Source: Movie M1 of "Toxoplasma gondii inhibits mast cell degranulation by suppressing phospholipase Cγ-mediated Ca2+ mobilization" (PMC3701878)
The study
The authors infect RBL-2H3 mast cells (a rat line) with T. gondii tachyzoites for about an hour, then trigger the IgE receptor with antigen and examine calcium signalling and granule release.

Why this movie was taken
To watch granule release in single living cells, with infected and uninfected cells in the same field. Cells carry anti-DNP IgE and were loaded overnight with FITC-dextran (green), which is taken up into granules. Its fluorescence is quenched at the acidic pH of granules and brightens when a granule opens to the outside, so a local green burst reports a release event. Parasites are RH strain expressing tomato protein (red; may look orange or yellow in the overlay). The grey image appears to be transmitted light. Confocal, 37°C, 1.7 images per second; playback 10× real time. Antigen (DNP-BSA, 10 ng/ml) is added when indicated in the movie; the methods give 1 min before and 9 min after, but the exact span of this file is not stated. No scale given.

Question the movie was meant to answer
After antigen is added, which cells show green bursts, when, and how do cells with and without parasites compare?

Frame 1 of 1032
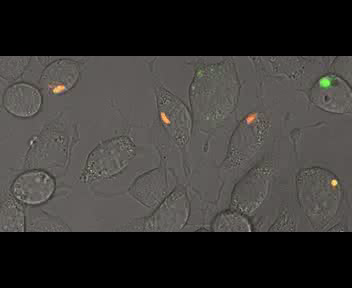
These rat mast cells hold secretory granules kept acidic by proton pumps, and their surface Fc receptors carry anti-DNP IgE. Multivalent DNP-BSA should cross-link those receptors, and in mast cells generally this drives Syk and PLCγ signalling, IP3-mediated calcium release and calcium entry, then granule fusion with the plasma membrane. Fusion opens a granule to neutral medium, relieving the quenching of its FITC-dextran, so each opening should flash locally. The experiment asks whether a Toxoplasma tachyzoite inside the same cell weakens that chain.

The cells appear to be at rest: no antigen cue is shown, and most have almost no FITC signal, as expected if their dextran is quenched, though poor loading would look the same. Spindle-shaped cells are spread with thin processes and grainy cytoplasm, while a few neighbours are rounded. Tomato signal marks parasites in or on four cells, elongated in three and a compact spot in the fourth, perhaps a tachyzoite seen end-on; one plane cannot prove they are internal. A large parasite-free cell has faint FITC puncta near one end, and another holds one large bright body, probably dextran in a less acidic compartment. Both signals precede any visible stimulus, so only new, transient brightening should count as release.

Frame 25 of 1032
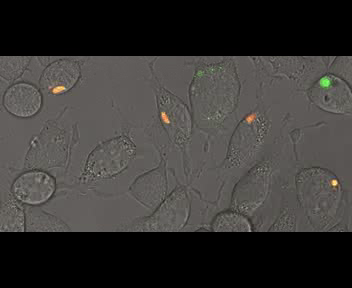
The mast cells stay at rest over roughly 14 s (at 1.7 images per second), with no FITC burst in any cell, with or without a parasite. This fits surface IgE that has not yet been cross-linked, since no antigen cue has appeared, and it gives a short baseline with little spontaneous granule fusion.

The large parasite-free cell's FITC puncta look crisper at the end, but the whole field sharpens at that same moment, so this is an image refresh rather than release. Those granules probably hold incompletely quenched dextran. The single large FITC body in its neighbour keeps its place and brightness, which argues for dextran retained in a less acidic compartment rather than a granule emptying to the outside.

The tomato-labelled tachyzoites also hold position. Free tachyzoites can glide a micrometre or more per second, so this fits settled parasites, though attached ones could also stay still.

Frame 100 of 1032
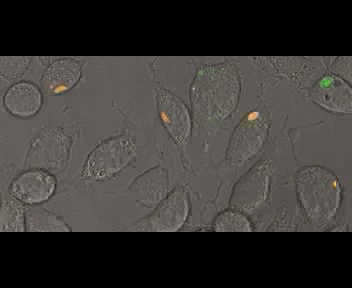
The mast cells show no FITC burst through this roughly 44 s interval, so spontaneous granule fusion still looks rare. The large parasite-free cell keeps its faint puncta, and the tachyzoites hold their places in or on their cells.

The large FITC body fades by about a third before any antigen cue, and tomato in three of the four parasites fades by roughly a quarter to a third over the same time. Two dyes in different compartments fading together points to bleaching, not dextran release.

At the very end granular texture, cell outlines and parasites change together, in cells with and without parasites. The focal plane has probably moved, so the narrower compact parasite need not have moved. The pale yellowish haze beside the parasite in one spindle-shaped cell appears with this shift and is not a clear release event.

The timing, about 59 s in, matches the planned antigen addition at 1 min, and adding fluid can disturb focus. Antigen may therefore be arriving, though no cue is shown. Even if it is, IgE receptor cross-linking, calcium entry and fusion usually take tens of seconds or longer, so the absence of bursts cannot yet separate infected from uninfected cells.

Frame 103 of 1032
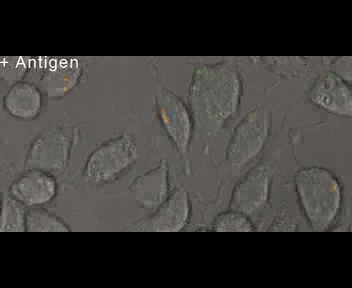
Antigen now reaches the mast cells: the movie's cue appears about 61 s in, so DNP-BSA can begin bridging the anti-DNP IgE on their Fc receptors. Less than 2 s separates these frames, and no cell with or without a parasite shows a convincing FITC burst. Receptor aggregation, Syk and PLCγ activation and the calcium rise have probably barely begun.

The large FITC body nearly disappears, but a granule opening should brighten before its dextran disperses. Tomato signal also fades or breaks up in several parasites at the same moment, and tomato does not report granule opening, so a focus shift during antigen addition is the better explanation. A ring-like, vacuole-shaped structure now shows where the FITC body was, supporting a large dextran-holding compartment.

Faint puncta toward the opposite end of the large parasite-free cell may be granules entering focus. They count as release only if they flare once focus settles.

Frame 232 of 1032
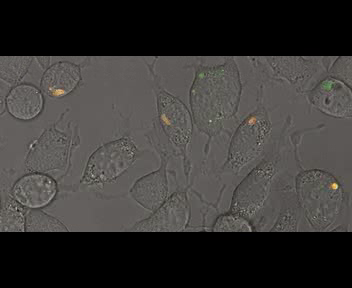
The mast cells have now had antigen for about 75 s, yet none shows a clear FITC burst, with or without a parasite. Receptor signalling is probably under way, but this movie has no calcium readout, and degranulation in RBL cells commonly begins after a lag of tens of seconds to minutes.

The large FITC body is back within about 13 s of the cue, along with the parasites and sharp cell granularity, confirming that its disappearance was a focus shift. It later dims and looks less compact, but tomato fades in several parasites too, so focus drift or bleaching explains this better than dextran release.

In the large parasite-free cell, one punctum near the lower end sharpens and then persists. It looks more whitish than FITC-bright, so it may be a refractile granule; a single fusion is possible but unproven. The parasites stay in place, and their host cells show no distinct FITC puncta, so poor dextran loading could also keep them silent.

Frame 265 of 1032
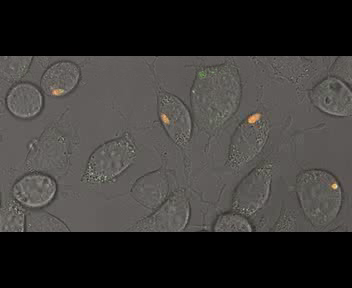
No mast cell shows a convincing granule opening about 75 to 95 s after antigen, with or without a parasite. The plane of focus moves in this interval: the parasite in one spindle-shaped cell widens into a full elongated profile as more of it enters the section, and thin processes near the substrate fade.

In the large parasite-free cell, a punctum at the margin brightens with this shift. It has been present as a whitish granule since before antigen and gains only a thin, weak FITC fringe, so it reads as a refractile granule coming into focus, not as fusion. The FITC body near the cell's upper end also brightens briefly and ends as a dimmer, ring-like patch, suggesting dextran in a vacuole or granule cluster.

The neighbour's large FITC body fades and then disappears without a preceding flare. Part of this could be the focus shift, but the dark vacuole beside it stays sharp, so real loss of signal is also possible: dextran may have been re-acidified or delivered elsewhere. A granule opening to neutral medium should have brightened first.

Parasite-bearing cells show no FITC burst, but neither do parasite-free cells, so no infection effect can be read yet.

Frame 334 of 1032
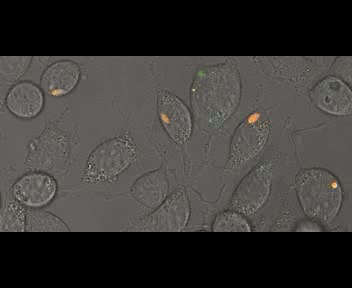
The mast cells still show no clear granule release about 95 to 135 s after antigen, although in other RBL-2H3 cells secretion was first detected about 90 to 120 s after DNP-BSA [PMC6048188]. The cells are therefore at the stage when fusion could begin at any moment.

In the large parasite-free cell, the marginal punctum facing a parasite-bearing spindle cell stays bright but whitish, as expected of a refractile granule. Faint FITC puncta toward the lower end resemble those seen before antigen and do not flare.

A second parasite-free cell shows faint, diffuse FITC among the granules at its upper pole, without a sharp burst. This at least suggests its granules took up dextran. The neighbour's large FITC body does not return even though its vacuoles look sharp, which favours real signal loss, though a changed focal plane remains possible.

The parasite-bearing cells show no clear FITC burst, and their tachyzoites stay put. Parasite-free cells are equally silent, so no difference can be read yet.

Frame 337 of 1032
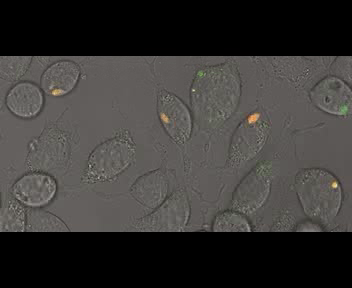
A parasite-free mast cell gives the first convincing granule release, about 2.3 min after antigen. It is the rounded, vacuole-bearing cell whose large FITC body had disappeared, but the new signal is at a different place, on its far margin away from that body and the vacuoles. FITC-dextran appears there faintly and then brightens strongly within about 1 to 2 s. This speed fits a fusion pore letting neutral medium into an acidic granule, with calcium probably triggering the fusion. The patch is broader than single granule puncta, so several granules may have opened together, or the freed dextran may be spreading. Parasites keep their shape and the burst starts before the picture refreshes, so a focus shift is unlikely.

The second parasite-free cell's FITC haze strengthens at its upper pole, but only with the refresh, so it needs to persist to count. Faint FITC also appears among granules beside the tachyzoite in the spindle cell with a parasite at its tip; if real, that infected cell did load dextran. No parasite-bearing cell clearly bursts, but one releasing cell cannot establish inhibition.

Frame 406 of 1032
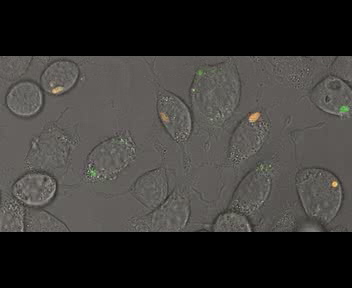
Antigen-driven release is now recruiting more parasite-free mast cells and repeating within one. In the vacuolated cell, the first FITC burst peaks within about 7 s, holds for roughly 10 s, then fades in steps until it is gone about 28 s after it began, as expected if freed dextran disperses. About 11 s later a second, brighter patch appears at the same margin and peaks within about 2 s, so further granules probably fuse at a favoured site, perhaps during a new calcium rise; antigen-driven calcium oscillations in RBL cells are known to correlate with exocytosis [PMC4133723].

A granular parasite-free spindle cell, silent until then, bursts at one tip about 2.8 min after antigen, within about 1 s, and fainter FITC follows at its opposite end some 5 s later. The staggered onsets suggest each cell crosses its own signalling threshold.

The second parasite-free cell's haze persists and resolves into puncta, making sustained release more plausible. Faint FITC beside one tachyzoite weakens without flaring. No parasite-bearing cell clearly bursts, which fits inhibition, but several uninfected cells are also silent.

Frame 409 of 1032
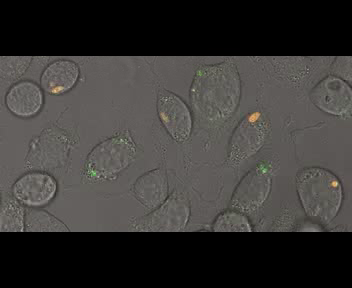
A second parasite-free mast cell now gives a clear burst about 3 min after antigen, at the upper pole where it already had faint FITC puncta. Within about 1 s those puncta become a bright, broader patch that persists into the next image, as expected if several granules crowded at that pole fuse together and neutral medium unquenches their dextran. This strengthens the earlier reading that its haze marked loaded granules, some perhaps already leaking or releasing.

At almost the same moment, the vacuolated cell's second patch dims and then nearly vanishes within about 1 to 2 s, much faster than its first. Wider fusion pores may let dextran escape quickly, though the picture refresh may exaggerate the abruptness. The opposite changes in the two cells argue against a shared focus shift as the main cause.

The granular parasite-free cell keeps FITC at both ends, so its signal is longer-lived. No parasite-bearing cell bursts.

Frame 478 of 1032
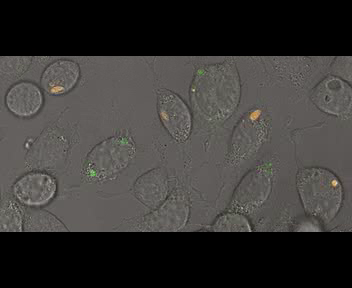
The responding mast cells now sustain release rather than recruiting clear new responders, about 3 to 3.7 min after antigen. The second parasite-free cell's polar FITC patch gains a brighter, compact core within about 13 s, stays near its peak for another 14 s or so, then fades in steps to scattered puncta over the last 12 s. Successive fusions, or dextran held in granules joined behind slow pores, could maintain it; dispersal or re-acidification after resealing could end it. The parasite next door stays bright, so a focus shift is an unlikely cause of the fade.

In the granular cell, FITC strengthens at the upper end within about 4 s while the opposite end stays bright, so release sites persist at both poles. The cell keeps its pointed upper tip and general outline, so release at this stage is not accompanied by an obvious change of shape.

The vacuolated cell stays silent, suggesting its two bursts were brief. No parasite-bearing cell clearly bursts, although several uninfected cells are silent too.

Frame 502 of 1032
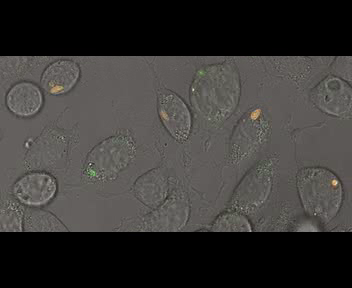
Release is subsiding at two sites while one persists, about 3.7 to 3.9 min after antigen, and no cell starts a new burst. Within about 2 s, the second parasite-free cell's polar puncta fall to a weak haze that then stays level, and the granular cell loses most FITC at its upper end. Dextran escaping through open pores, or granules resealing and re-acidifying, could do this. The picture refresh may sharpen the drop, but the granular cell's opposite end stays bright and the tachyzoites keep their tomato signal, so a field-wide focus shift is unlikely.

That lasting patch suggests release is controlled locally within one cell: its granules may still be fusing, or holding dextran behind narrow pores. A small refractile body beside it could be a swollen granule or vacuole.

The large cell's marginal punctum stays white, as expected of a refractile granule. No parasite-bearing cell bursts, but many uninfected cells remain silent too.

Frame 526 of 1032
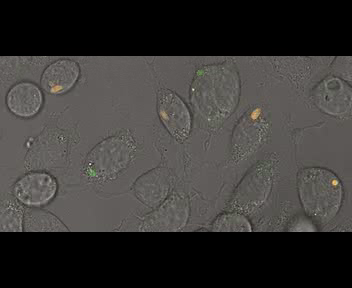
The mast cells show a lull in release about 3.9 to 4.1 min after antigen, with no new FITC burst in any cell, with or without a parasite. The vacuolated cell, the first to burst, also stays quiet.

The granular cell's surviving patch persists at the same end and softens only slightly over about 14 s. The second parasite-free cell's weak polar haze also stays nearly level. Freely open granules should lose soluble dextran faster, as the vacuolated cell did, so the remaining dextran is probably held behind narrow or resealed pores, or bound to granule matrix. Slow, continuing fusion that balances the loss is also possible.

The large cell's FITC patch at its upper end looks softer but stays in place, as it has since before antigen, so it still reads as a retained compartment rather than release. Tachyzoites remain settled, and the pause in responding uninfected cells shows that silence over a short interval says little about infection.

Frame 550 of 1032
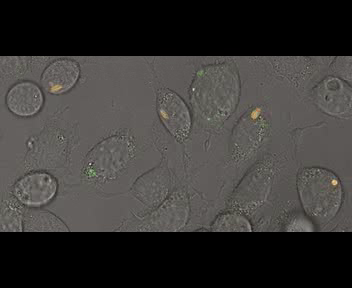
The mast cells stay in a low-release phase about 4.1 to 4.4 min after antigen, with no new burst in any cell, and the signal left from earlier release keeps falling. The granular cell's patch dims by about a third but stays at the same end, again pointing to locally retained dextran. The second parasite-free cell's polar haze falls to near the detection limit, as expected if its unquenched dextran is dispersing or being re-acidified. Both drops come with a picture refresh, so their speed is uncertain.

In the infected spindle cell with a tachyzoite at its upper tip, faint FITC shows again among the granules beside the parasite and persists as weak puncta. It is no stronger than the faint signal seen there before, and roughly a tenth of the uninfected bursts. This supports the view that the cell loaded dextran, but incompletely quenched granules explain it as well as a few small or slow openings would. It is therefore not evidence that an infected cell has released.

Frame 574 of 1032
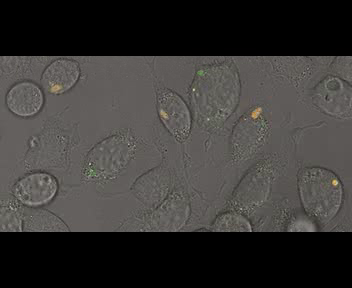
The mast cells remain in a low-release phase about 4.4 to 4.6 min after antigen, with no strong new burst in any cell. The second parasite-free cell shows a faint FITC haze among its polar granules again for most of the interval. A few further openings could do this, but the signal is diffuse and far below its earlier burst, so partly unquenched dextran near the detection limit fits as well.

In the spindle cell with a tachyzoite at its tip, the puncta beside the parasite stay faint and do not flare or spread. Such stability favours loaded, incompletely quenched granules over active release. The granular cell's patch shrinks slightly but stays at the same end, consistent with slow dextran loss or re-acidification. Tachyzoites stay settled.

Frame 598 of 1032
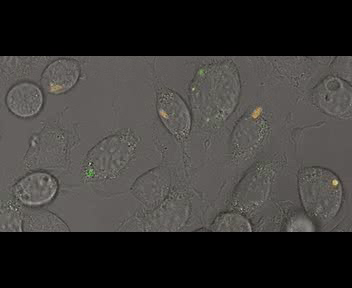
The granular parasite-free mast cell possibly renews release at its lower end, about 4.6 to 4.9 min after antigen. Its shrinking FITC patch regains a brighter, compact core within about 2 s, then stays nearly steady for the remaining 12 s or so. One or a few more granules fusing beside those already open could do this, with dextran leaving slowly through narrow pores. However, the rise coincides exactly with an image refresh, unlike the earlier clear bursts, which began between refreshes, so better rendering of the existing patch is an equal alternative.

The second parasite-free cell keeps its faint polar haze without a burst. No parasite-bearing cell clearly releases: the parasite in the rounded cell turns yellower for about 10 s and reverts, but no FITC appears in granules around it, so this is not convincing exocytosis. The puncta beside the parasite at the spindle cell's tip also do not flare.

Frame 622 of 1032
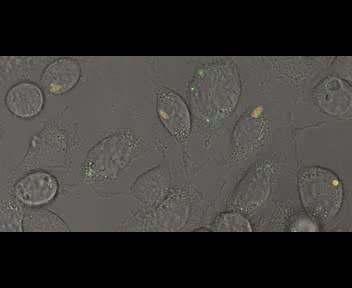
The mast cells fall back towards low release about 4.9 to 5.1 min after antigen, with no new FITC burst in any cell. In the granular parasite-free cell, the core at the lower end breaks up within about 2 s into dimmer puncta, which then stay level. Freed dextran may have dispersed through widening pores, or granules may have resealed and re-acidified, leaving a residue in neighbouring compartments. The large cell's FITC body stays bright, arguing against a field-wide loss of signal, but this core both appeared and faded at picture refreshes, so even its existence as a separate release event is uncertain.

The infected spindle cell with a tachyzoite at its tip loses most of the faint FITC beside the parasite at the same refresh, without a preceding flare, as expected of weak signal near the detection limit and not of exocytosis. The second parasite-free cell keeps its polar haze, probably loaded granules near the detection limit. Tachyzoites stay settled.

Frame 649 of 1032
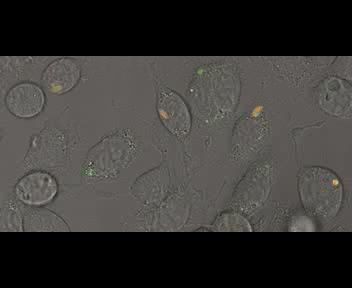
The mast cells stay in their low-release phase about 5.1 to 5.4 min after antigen, with no new FITC burst in any cell, with or without a parasite. Signalling may have fallen below the fusion threshold, or the granules docked at the earlier release sites may be used up; without a calcium readout the movie cannot separate these.

The granular parasite-free cell keeps weak FITC puncta at its lower end, and the second parasite-free cell keeps its polar haze, both only slightly dimmer by the end. This slow loss fits residual dextran in resealed or narrow-pored granules. Granular texture softens at the same final refresh in the cell with the compact parasite, so the dimming need not be biological.

The large cell's upper FITC body persists, still reading as a retained compartment. Around the tachyzoite in the infected spindle cell, only faint yellowish specks appear, without a flare, so its silence continues. So does that of most uninfected cells.

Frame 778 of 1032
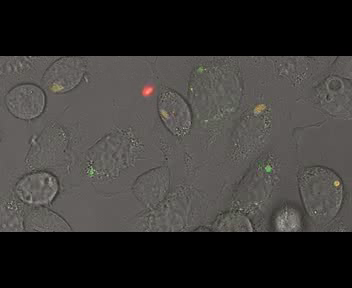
Two parasite-free mast cells return to release after the lull. In the granular cell, the FITC patch at the lower end doubles within about 1 s, about 6.1 min after antigen, and this time the gain persists to the end of the interval, so further fusion there is probable. In the second cell, the weak polar haze gives way to a compact FITC patch about 6.5 min after antigen, reaching a plateau within about 4 s. Granules at both sites therefore remained fusion-competent and were not simply exhausted; a new calcium rise is a plausible trigger.

A parasite-free cell near the lower edge that has never flashed loses its smooth outline and becomes flat and frilly-edged. This probably reflects the actin-driven ruffling that antigen causes in RBL cells, so a cell without FITC bursts may still be responding, perhaps because it took up little dextran.

A new tachyzoite arrives beside the other infected spindle cell, the one with its parasite midway along its length. It shows first as a pale refractile body, then with a diffuse tomato haze that sharpens into a bright spot as it moves down along the cell. It is probably an extracellular parasite settling into focus, though active gliding is possible, and no invasion is visible. Its tomato signal is much stronger than that of the settled parasites, several of which turn yellower, probably because their tomato has bleached.

No parasite-bearing cell bursts, but many uninfected cells also stay silent.

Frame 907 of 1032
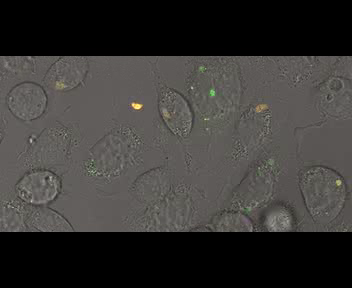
Release moves between parasite-free mast cells about 6.6 to 7.9 min after antigen. The second parasite-free cell's patch roughly doubles in brightness and briefly becomes two-lobed, probably from another granule opening beside the first. It stays strong for roughly 40 s, then fades to puncta, as dispersal or re-acidification would produce. About 7.8 min after antigen FITC appears at this cell's opposite end, possibly a new site, although it lies on the border with a rounded neighbour.

The large parasite-free cell finally gives a convincing candidate, about 7.1 min after antigen: a compact FITC spot jumps from nothing to nearly full brightness over its body within about 1 s and persists, while its older upper patch shows no matching change. Such an abrupt start fits fusion at its upper or lower membrane, with slow dextran escape, better than a compartment drifting into focus. The granular cell's patch weakens to puncta.

The newly arrived tachyzoite turns and shifts slowly along and away from its neighbouring spindle cell, without visible invasion. Over about a minute it turns yellow while its red emission holds, so bleaching alone no longer explains the parasites' yellowing; tomato photoconversion or channel overlap may contribute. No parasite-bearing cell bursts.

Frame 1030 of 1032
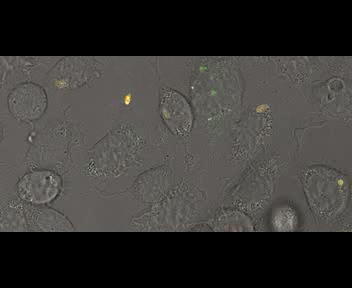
The parasite-free mast cells make a last round of release and then go nearly quiet, about 7.9 to 9.1 min after antigen. The second cell's FITC gathers among granules at its opposite end by about 8.3 min, supporting a new site there, while its original pole fades; both ends are nearly dark by about 8.9 min. The granular cell flares near its upper end at about 8.6 min, at a spot farther along the margin than its earlier upper site. That flare lasts only about 2 s at full strength and is gone within about 16 s, as expected if freed dextran escapes quickly. Its lower patch also disappears. The large cell's newer spot dims slowly while its old upper body persists, consistent with slow dextran loss.

The extracellular tachyzoite turns, stands briefly end-on and then lies along a new direction, travelling only about one body length. It may be pivoting on an attachment: in other work, tachyzoites on flat surfaces twirl upright on the posterior end [PMC3906025]. It does not enter a cell.

Over the movie, three parasite-free cells clearly released and a fourth probably did, whereas none of the four parasite-bearing cells burst convincingly. That fits inhibition, but four cells, uncertain dextran loading and many silent uninfected neighbours cannot prove it.

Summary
These mast cells store FITC-dextran in acidic granules. Antigen bridges IgE receptors, and in mast cells generally the resulting calcium rise drives granule fusion; neutral medium then unquenches the dextran. Calcium itself is not shown here.

During the first minute no cell burst. Antigen was cued at about 61 s, but the first convincing release came only about 2.3 min later, in a vacuolated parasite-free cell; secretion from other RBL-2H3 cells was first detected 90 to 120 s after DNP-BSA [PMC6048188]. A granular cell followed at 2.8 min and a second parasite-free cell at 3 min, so each cell probably reached its fusion threshold separately. Clear bursts typically rose within 1 to 2 s, were local, mostly at cell poles or margins, and lasted from seconds to over a minute. After a lull from about 4 to 6 min, the granular cell probably renewed release at 6.1 min, the second cell did so at 6.5 min, and a large cell probably released at 7.1 min. The last clear flare was near 8.6 min, and the second and granular cells were almost dark by 9.1 min. The original parasites stayed settled, while a late extracellular tachyzoite pivoted without visible invasion.

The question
Three parasite-free cells clearly burst (frames 337, 406, 409 and 478) and a large fourth probably did (frame 907). Release recurred in the second cell (frame 778) and the granular cell (about 6.1 and 8.6 min after antigen). None of the four parasite-bearing cells burst convincingly. The infected spindle cell with a parasite at its tip showed only faint FITC, about a tenth of a real burst (frames 337 and 550), which fits loaded granules better than release.

The movie answers which cells burst and when, but compares infected and uninfected cells only partly. About fifteen parasite-free cells are wholly or partly in view and only four responded. If four of all nineteen or so cells responded at random, all four infected cells would be silent about a third of the time. The study's calcium movies point the same way as inhibition: repeated calcium spikes are common in the uninfected culture and rarer in the infected one. Still, loading is uncertain, one plane misses events, and parasite entry is unproven.

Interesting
1. Responding cells reuse or switch sites: the vacuolated cell burst twice at one margin, the granular cell released at both ends and later at a third spot, and the second cell probably lit up at its opposite end. Granule clustering or local calcium could set these sites. I am fairly confident of the pattern, not the cause. Imaging calcium and a granule-membrane marker together in 3D would test it.

2. The first cell to release had earlier lost its large FITC body. The body faded with bleaching, then vanished by frame 241 without a flare, about 55 s before the cell's first burst at another margin. A dark vacuole lay beside the body from the start and stayed sharp, so focus alone does not explain the loss easily; re-acidification, delivery elsewhere or dextran escape remain. Confidence is moderate for real signal loss, low for mechanism or any link to the burst. Ammonium chloride would reveal quenched dextran, and a pH-insensitive dextran would show escape.

3. By frame 1030 several cells are flatter with frillier margins: the vacuolated, granular and second cells, a lower-edge parasite-free cell that never flashed, and two parasite-bearing cells, the rounded one and the tip-parasite spindle. Other cells and a fine process stay sharp, so focus drift is not enough. Antigen-driven actin remodelling may occur without detectable release, though ordinary spreading could contribute. Confidence is moderate for the shape change, low for its cause. F-actin imaging with and without antigen, in confirmed infected cells, would test this.

